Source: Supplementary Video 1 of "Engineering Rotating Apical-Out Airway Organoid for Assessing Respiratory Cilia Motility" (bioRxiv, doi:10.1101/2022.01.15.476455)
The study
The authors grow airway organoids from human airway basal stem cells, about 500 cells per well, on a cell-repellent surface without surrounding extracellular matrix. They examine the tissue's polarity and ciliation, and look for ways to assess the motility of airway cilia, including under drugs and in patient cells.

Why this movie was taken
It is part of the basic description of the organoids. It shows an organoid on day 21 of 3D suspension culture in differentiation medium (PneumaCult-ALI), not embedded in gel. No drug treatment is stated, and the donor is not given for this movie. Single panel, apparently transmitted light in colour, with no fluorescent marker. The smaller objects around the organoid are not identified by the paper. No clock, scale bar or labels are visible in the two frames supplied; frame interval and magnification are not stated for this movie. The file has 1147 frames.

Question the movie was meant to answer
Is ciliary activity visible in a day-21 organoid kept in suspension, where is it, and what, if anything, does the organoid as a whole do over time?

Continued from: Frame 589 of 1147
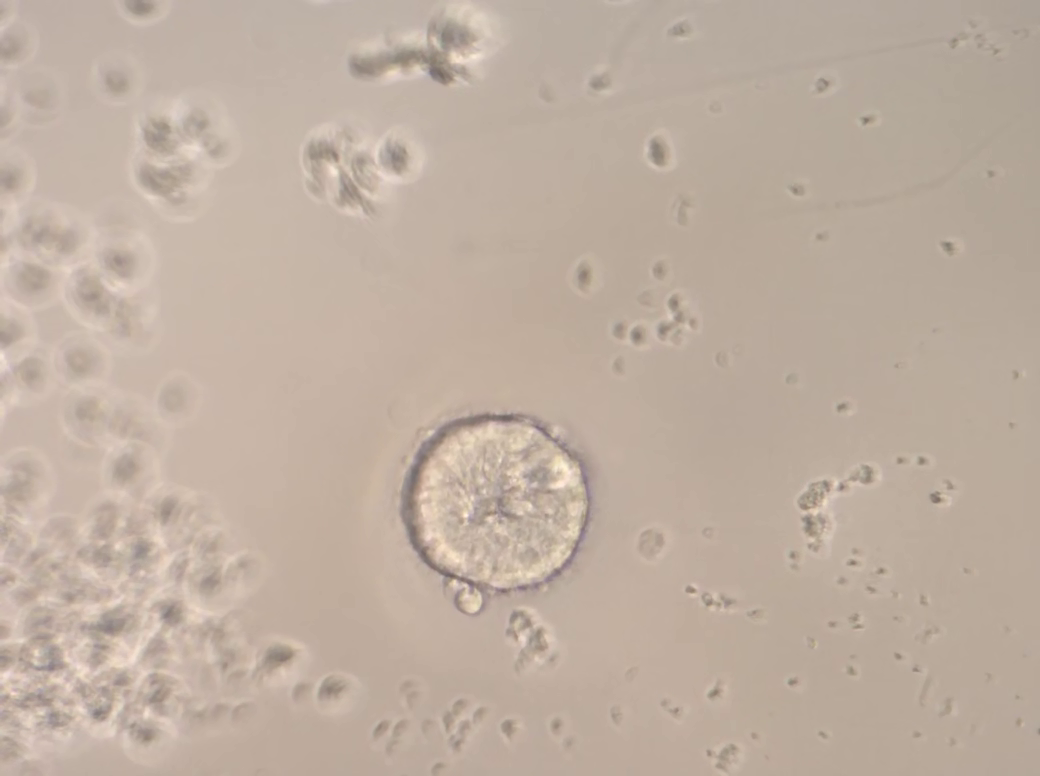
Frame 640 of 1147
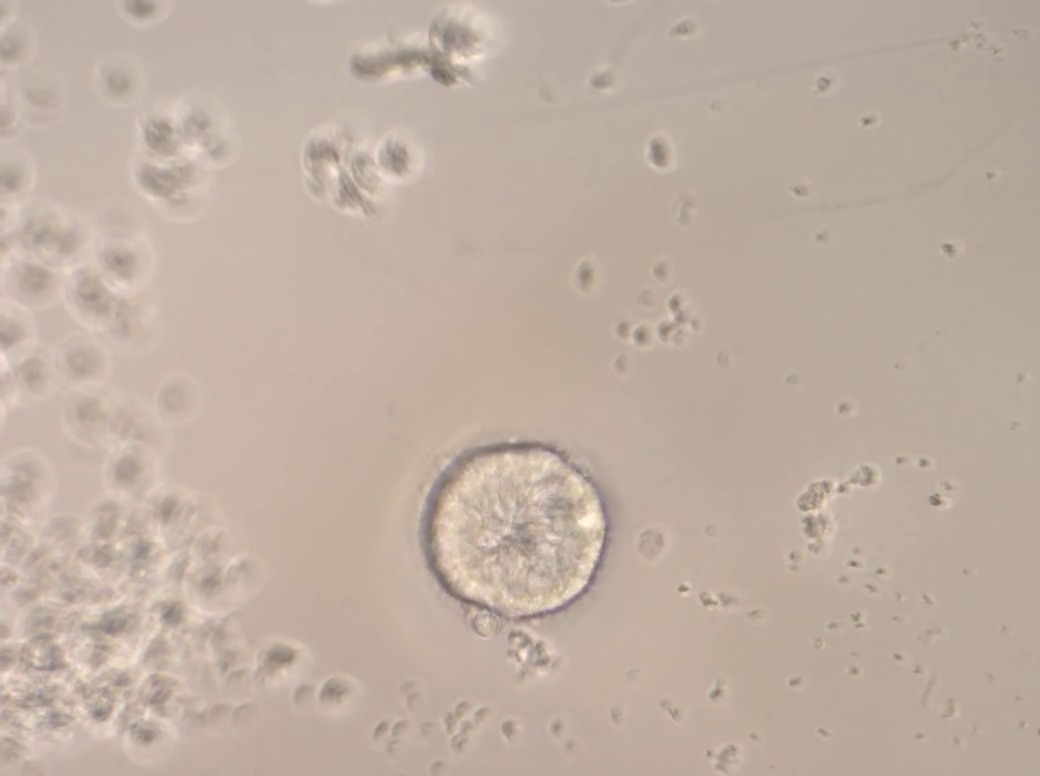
The organoid keeps gliding on its diagonal course, covering about another fifth of its diameter at an even pace, but its torques no longer balance fully and a slow roll returns. The paired bodies on its lower margin draw in against the outline and blur, while the bright patch shifts about ten degrees clockwise around the opposite flank. Those unequal shifts fit an out-of-plane tilt better than simple spinning. Its heading holds, so a modest roll need not redirect the net thrust.

The cell clump ahead moves outward by nearly half as much as the organoid, and the gap almost closes, so contact or squeezed-out fluid could now push it. Farther ahead on the other flank, however, a few small particles drift slightly toward the organoid. An advancing sphere should tend to push them away, so this inflow favours local ciliary pumping, although wall-guided return flow is possible. The larger cell nearby stays put, probably stuck to the floor. Ciliary strokes remain unresolved.

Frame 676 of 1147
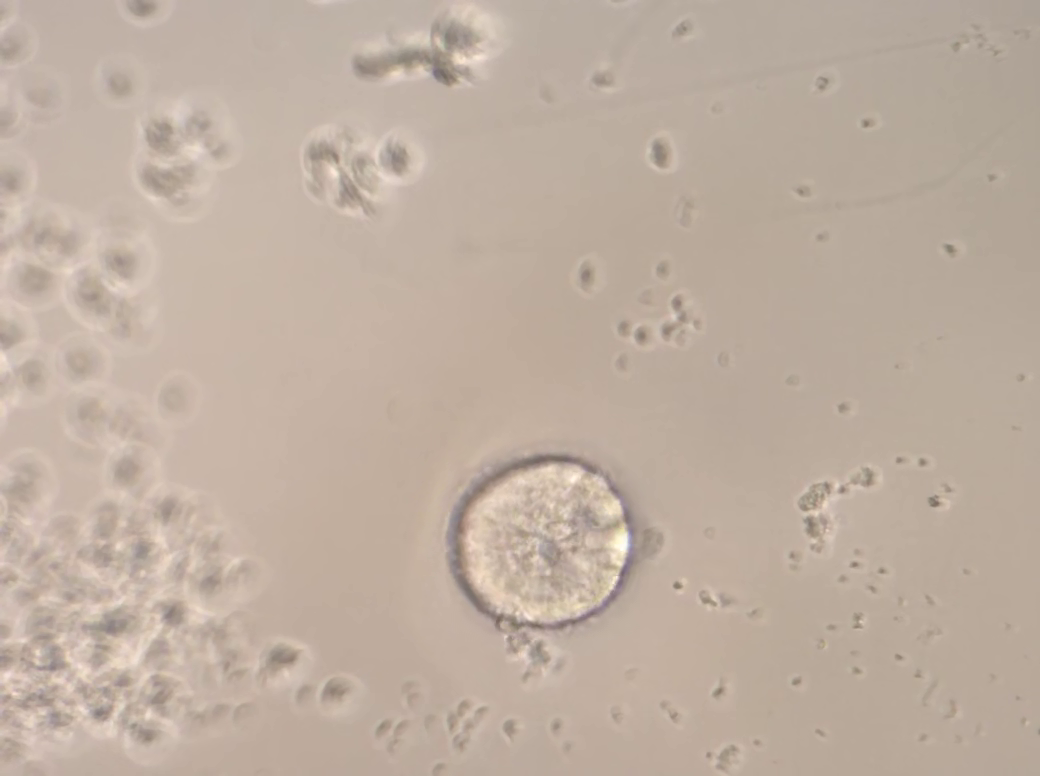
The organoid bends off its diagonal course toward the large flank cell, covering about a sixth of its diameter slightly faster than before, and continues its slow roll, so its net drive changes direction while a small torque persists. The paired attached bodies shrink behind the lower margin while the bright patch slips a few degrees clockwise and out to the rim. Around the same time the central striations tighten to a dark spot with a crease running toward that patch, as would happen if a different set of cell borders tilted into view. Ciliated patches carried round by this roll could bend the path, though rubbing against the clump could do the same.

The organoid now reaches the large flank cell and the clump, yet neither moves appreciably. The flank cell probably sticks to the well floor, with the tissue's rim passing over or against it. The clump, which was moving outward before, now holds still as the organoid slides past, perhaps because the motion is mostly tangential there or because the clump is caught.

Small particles just ahead of the organoid drift slightly toward it, against the push expected from an advancing sphere. This repeats the earlier inflow and favours local pumping by outward-facing cilia, though individual strokes remain unresolved.

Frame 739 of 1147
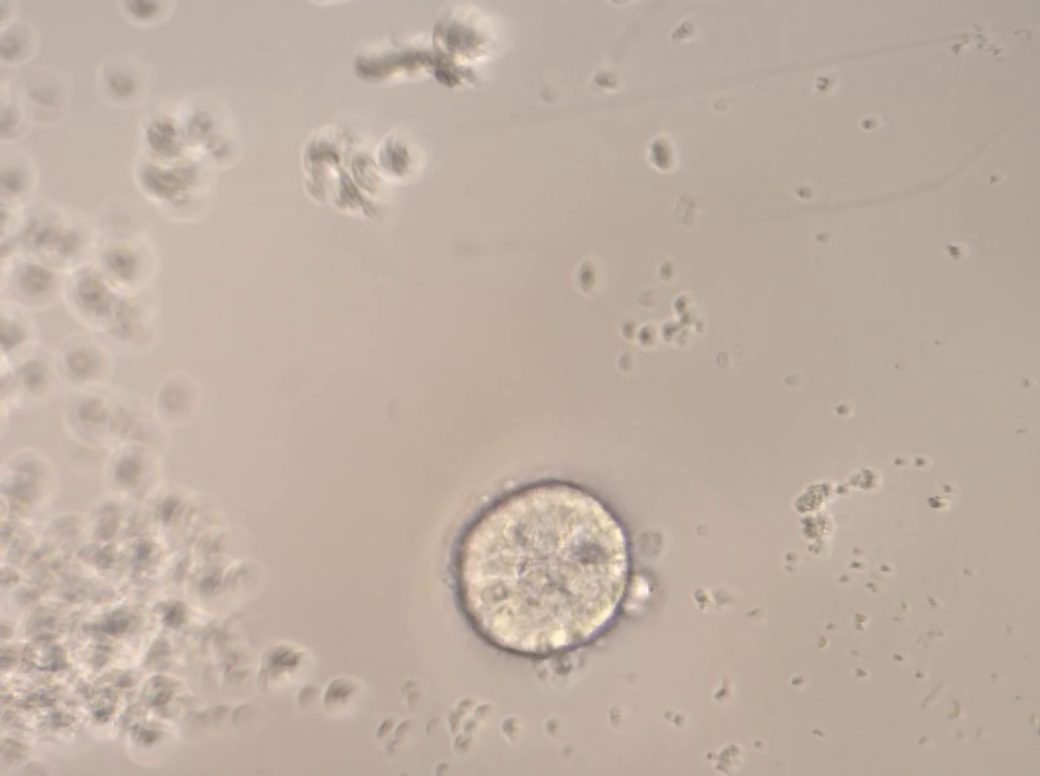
The organoid stops against the flank cell and backs away, so its cilia, nearby surfaces or both are now redirecting its thrust. It nudges against that cell, then withdraws sideways while still moving past the lower clump, a net shift of about a sixth of its diameter. The flank cell reappears in the same place, which supports its being stuck to the floor.

The roll continues: the bright patch emerges as a distinct knob and slips about 15 degrees clockwise, confirming an attached cell or bleb, while rounded bodies move inward from the lower rim. New ciliary patches may therefore face the floor, though contact with the flank cell could equally deflect the tissue.

A dark particle beside the knob holds still, then moves quickly in and stays next to it as the organoid withdraws. It outpaces the tissue while larger bodies just beyond barely move, suggesting a very local ciliary current, or sticky mucus followed by towing. Strokes remain unresolved.

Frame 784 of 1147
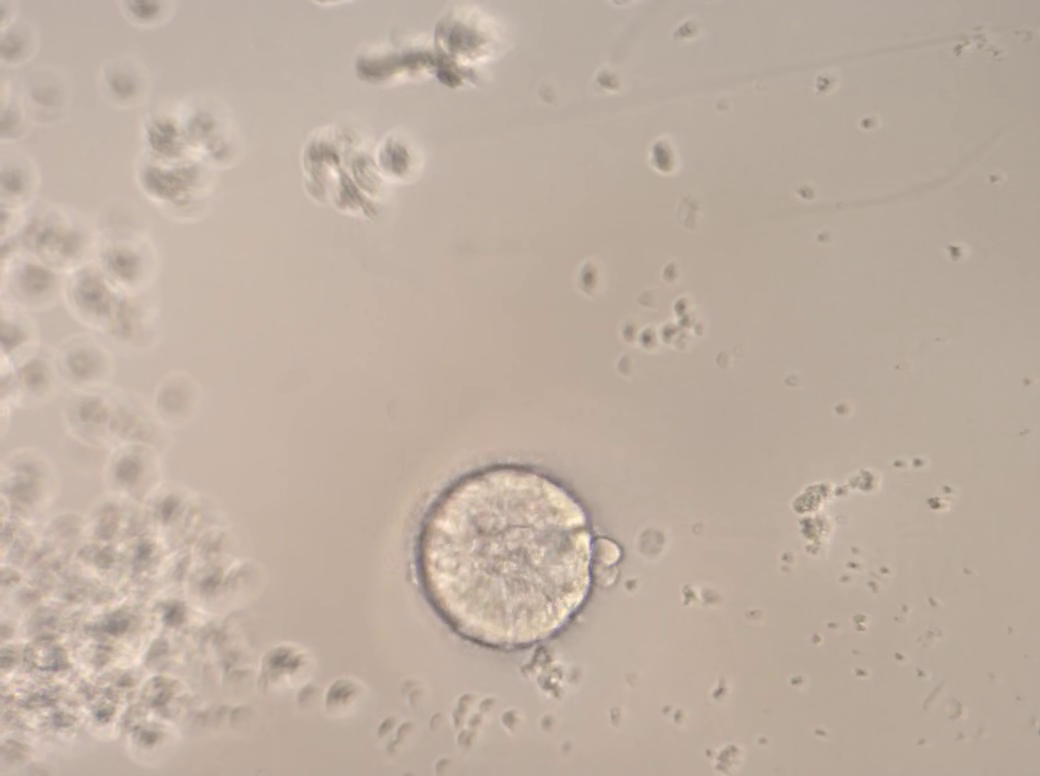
The organoid breaks away from the flank cell and heads obliquely toward the crowded loose cells, so its net drive has recovered after a near stall. It creeps toward the lower clump at first, then speeds up late, covering most of a net fifth of its diameter.

Its turn also changes: the bright knob now slips about 10 degrees counterclockwise, reversing its earlier sense, and resolves into two rounded bodies, supporting its identity as the former top pair. A dark spot inside shifts toward that flank while creases sweep through the lower half, so out-of-plane rolling continues. Release from contact, or ciliated patches rolling to new positions, probably allows the faster escape.

The lower clump follows about half as far and stretches toward the rim, suggesting a mucus link or local flow. A dark particle, probably the one seen beside the knob, is left behind, arguing against firm towing. Particles beyond the knob drift inward even during the stall, which wake alone would not explain and ciliary pumping could. Strokes remain unresolved.

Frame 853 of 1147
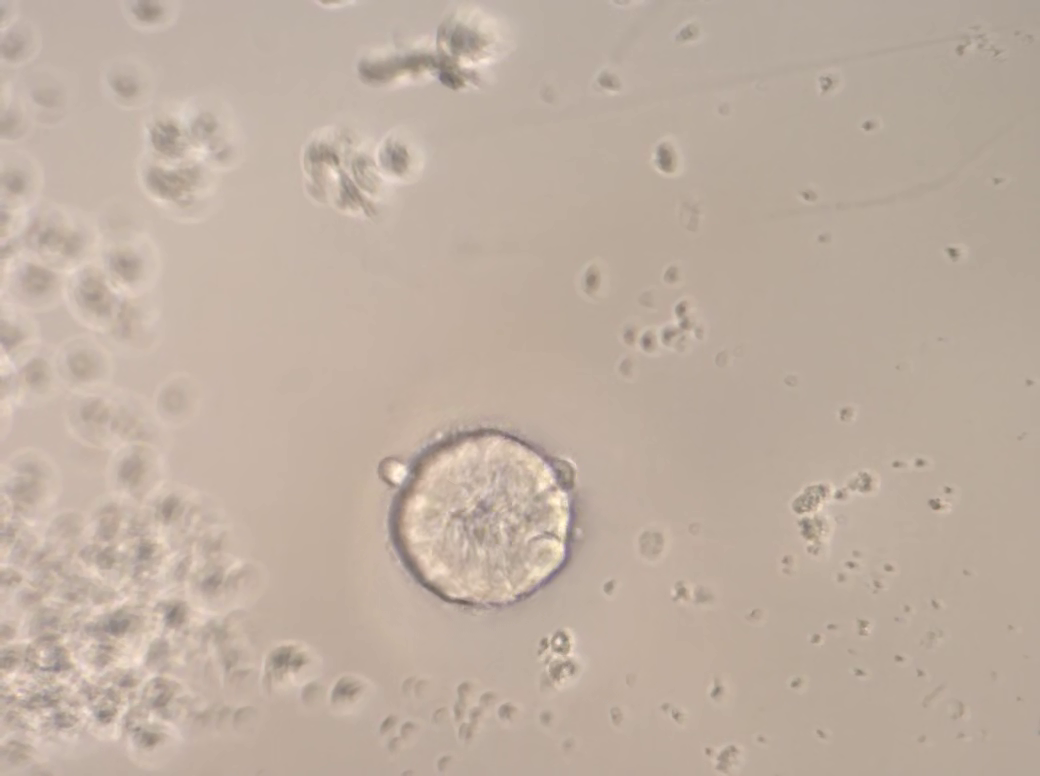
The organoid first rolls almost on the spot, then glides off, so its cilia can probably deliver torque with little net thrust, the converse of its earlier glide without turning. For most of the interval its centre barely moves. Meanwhile the paired bodies travel about 30 degrees counterclockwise and start sinking behind the rim, and a body emerges on the opposite flank, probably the former lower pair. Those opposite changes show out-of-plane roll plus spin. Rolling in place also suggests a fluid layer beneath, since gripping the floor should carry the tissue along.

The organoid then leaves abruptly, away from the lower clump, ending about a quarter-diameter away. Reoriented ciliated patches or release from the clump could explain this. The clump first swings the same way as the turning rim and separates, fitting surface drag or ciliary flow, and is left behind, arguing against a firm mucus tether. The dark particle moves mainly at departure, so wake could explain that. Strokes remain unresolved.

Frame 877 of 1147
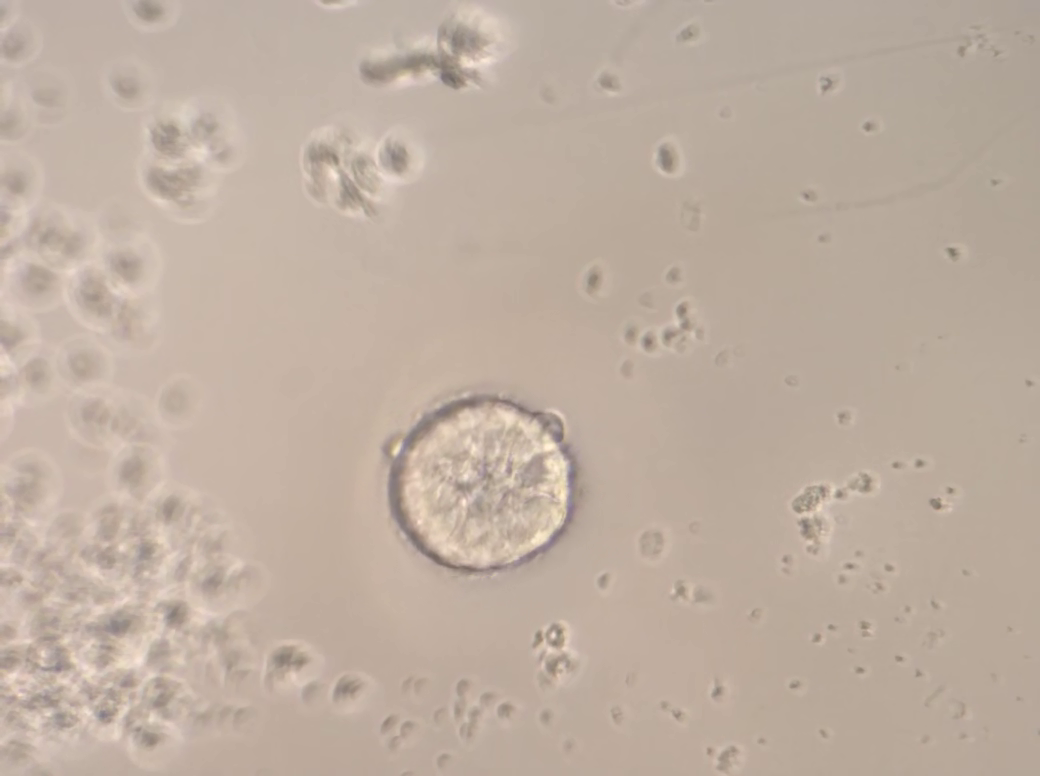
The organoid's departure settles into a curving glide, so its cilia are probably now delivering thrust and torque together. It leaves the lower clump by about a fifth of its diameter, losing some of its initial speed but still moving nearly twice as fast per frame as in its early glides. Its heading swings from toward the crowded loose cells to away from them. Release from the clump could have started this escape, but recoil should die almost at once in viscous fluid, so continued travel with open fluid between them favours ongoing propulsion.

The counterclockwise turn continues, but the out-of-plane tilt reverses. The paired bodies, which were sinking, now rise past the rim and move about 10 degrees counterclockwise, while the body opposite, which had emerged, sinks behind its own margin. The crease inside moves the same way as a dark patch comes into view beside it. A change of tilt as the path curves fits ciliated patches being carried to new positions.

The lower clump and the dark particle both drift toward the departing tissue, the clump by roughly a fifth as far, while the larger loose cell on the flank stays put. Wake could explain that drift without ciliary pumping. A fine fringe persists on the leading margin, but strokes remain unresolved.

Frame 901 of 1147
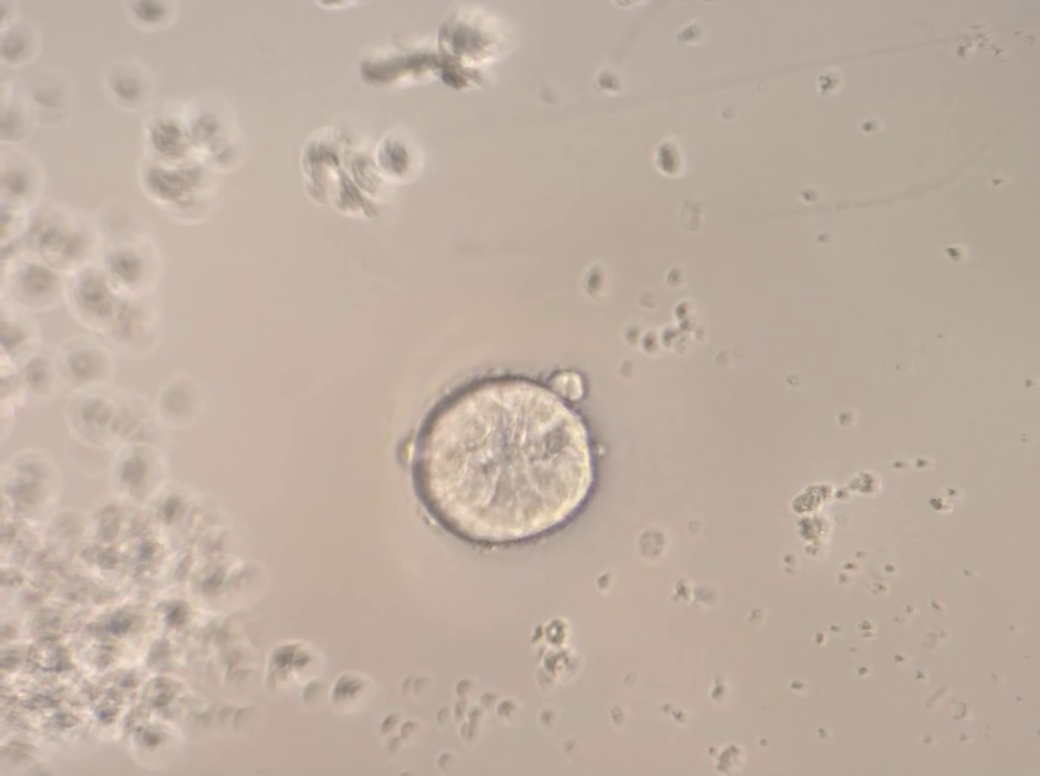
The organoid keeps gliding and turning together with no sign of fading, so its outward-facing cilia are probably delivering steady thrust and torque. It travels obliquely away from the crowded loose cells by just under a fifth of its diameter, at about the same pace per frame as before.

The roll also continues in the same sense. The paired bodies on its leading flank move about 10 degrees counterclockwise and rise into full profile, while the body opposite shifts further the same way and shrinks behind the rim. A tiny bump appears on another flank as the striations draw together at the centre and the crease beside the dark patch fades. Tilt plus spin of a cohesive epithelium would explain these changes.

The lower clump, which trailed before, now hardly moves, and the small cells just ahead stay put. Propulsion clearly outlasts any recoil from the clump, but the still neighbours, possibly stuck to the floor, give no new evidence of pumping. Strokes remain unresolved.

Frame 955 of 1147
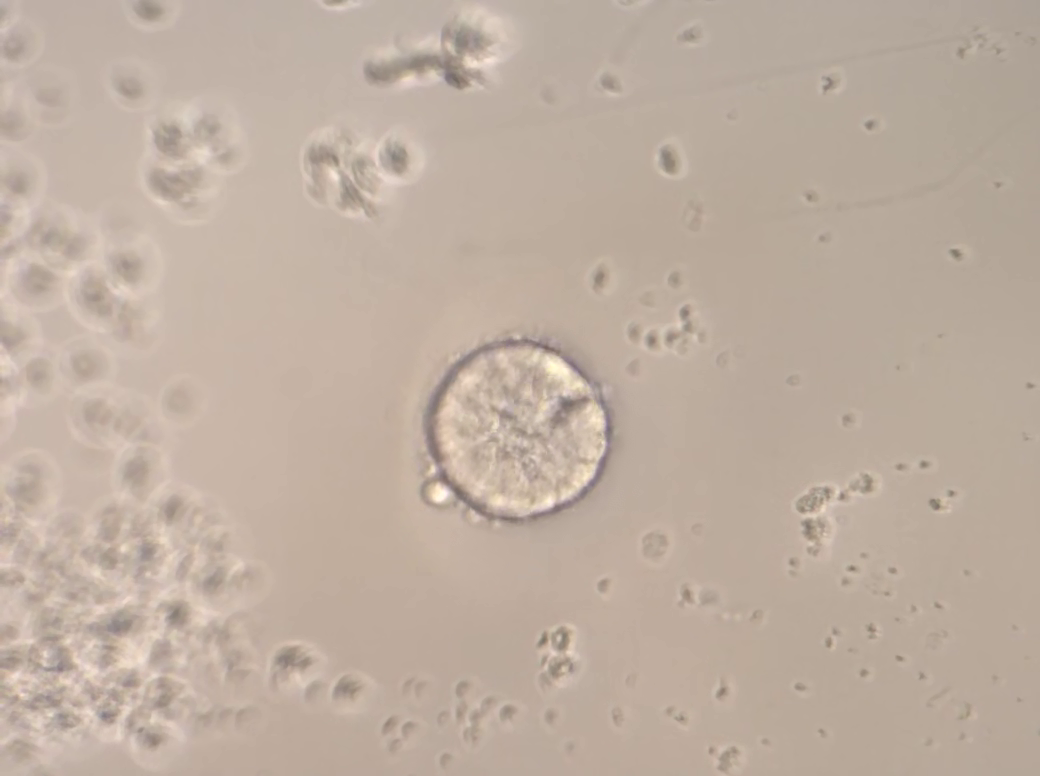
The organoid's glide falters while its turn carries on, so its cilia can probably sustain torque as their net thrust fades and changes direction. It first swings to head straight away from the lower clump, nearly stalls, then slips off sideways on a new heading and regains speed, for a net fifth of its diameter.

The body on its far-left flank swings about 40 degrees counterclockwise, even through the stall, and re-emerges as a rounded knob, while the upper body sinks behind the rim. One flank that was sinking now rises and the other does the opposite, so the out-of-plane tilt has probably reversed again, or the tissue is wobbling about an oblique axis. The dark patch sharpens into a wedge reaching the rim, probably a fold or cleft turning into view.

No neighbour visibly touches the organoid during the stall, which favours reoriented ciliated patches or changing beat over collision, though unseen floor contact remains possible. The row of small cells ahead, on the side opposite the lower clump, shifts only a little, and strokes remain unresolved.

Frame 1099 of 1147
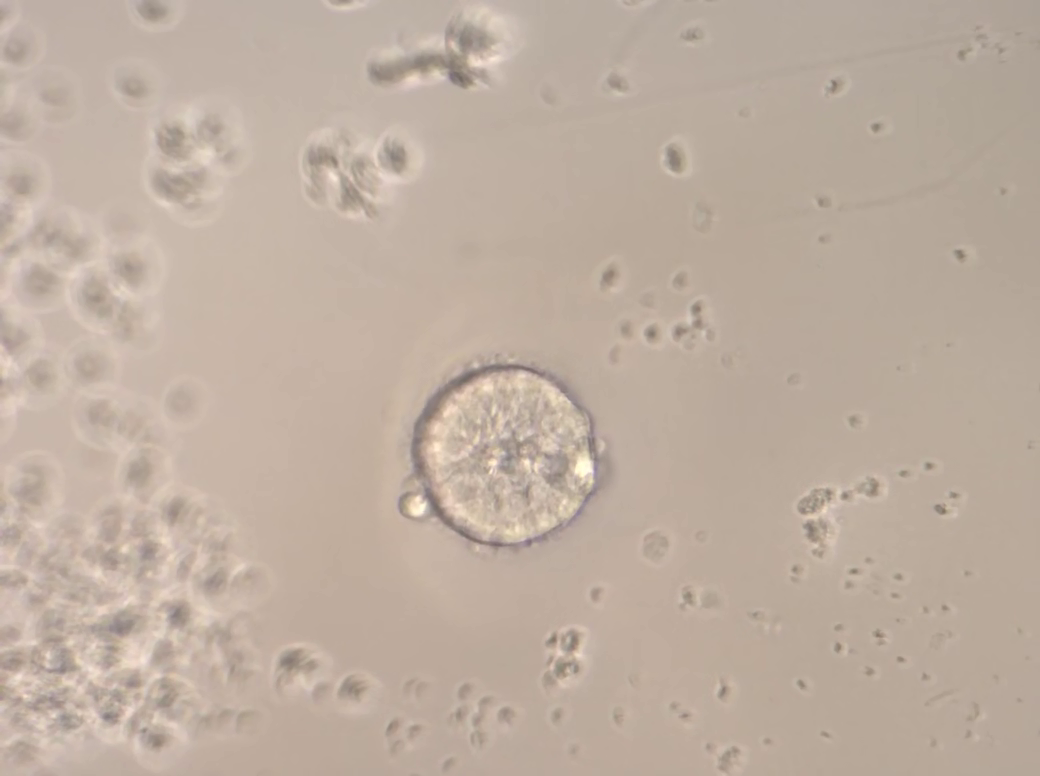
The organoid reverses again and then loses speed while still turning, so its cilia probably sustain torque as their net thrust fades. It first heads toward the row of small cells opposite the lower clump, by about a seventh of its diameter, then backs away and curves toward the crowded loose cells, creeping by the end.

The reversal coincides with an out-of-plane roll: the dark wedge disappears from the rim, oblique creases appear and fade, and a bright patch, perhaps an attached body or the edge of that fold, slides out to the flank. Patch and opposite knob then both slip about 10 degrees clockwise, so the earlier counterclockwise spin has also reversed.

No neighbour visibly blocks the tissue, which favours ciliated patches rolling to new positions, although floor contact is hidden. The nearest small body in that row shifts sideways, then slightly outward even as the organoid withdraws. Wake should draw it in, so a local ciliary current is possible. Strokes remain unresolved.

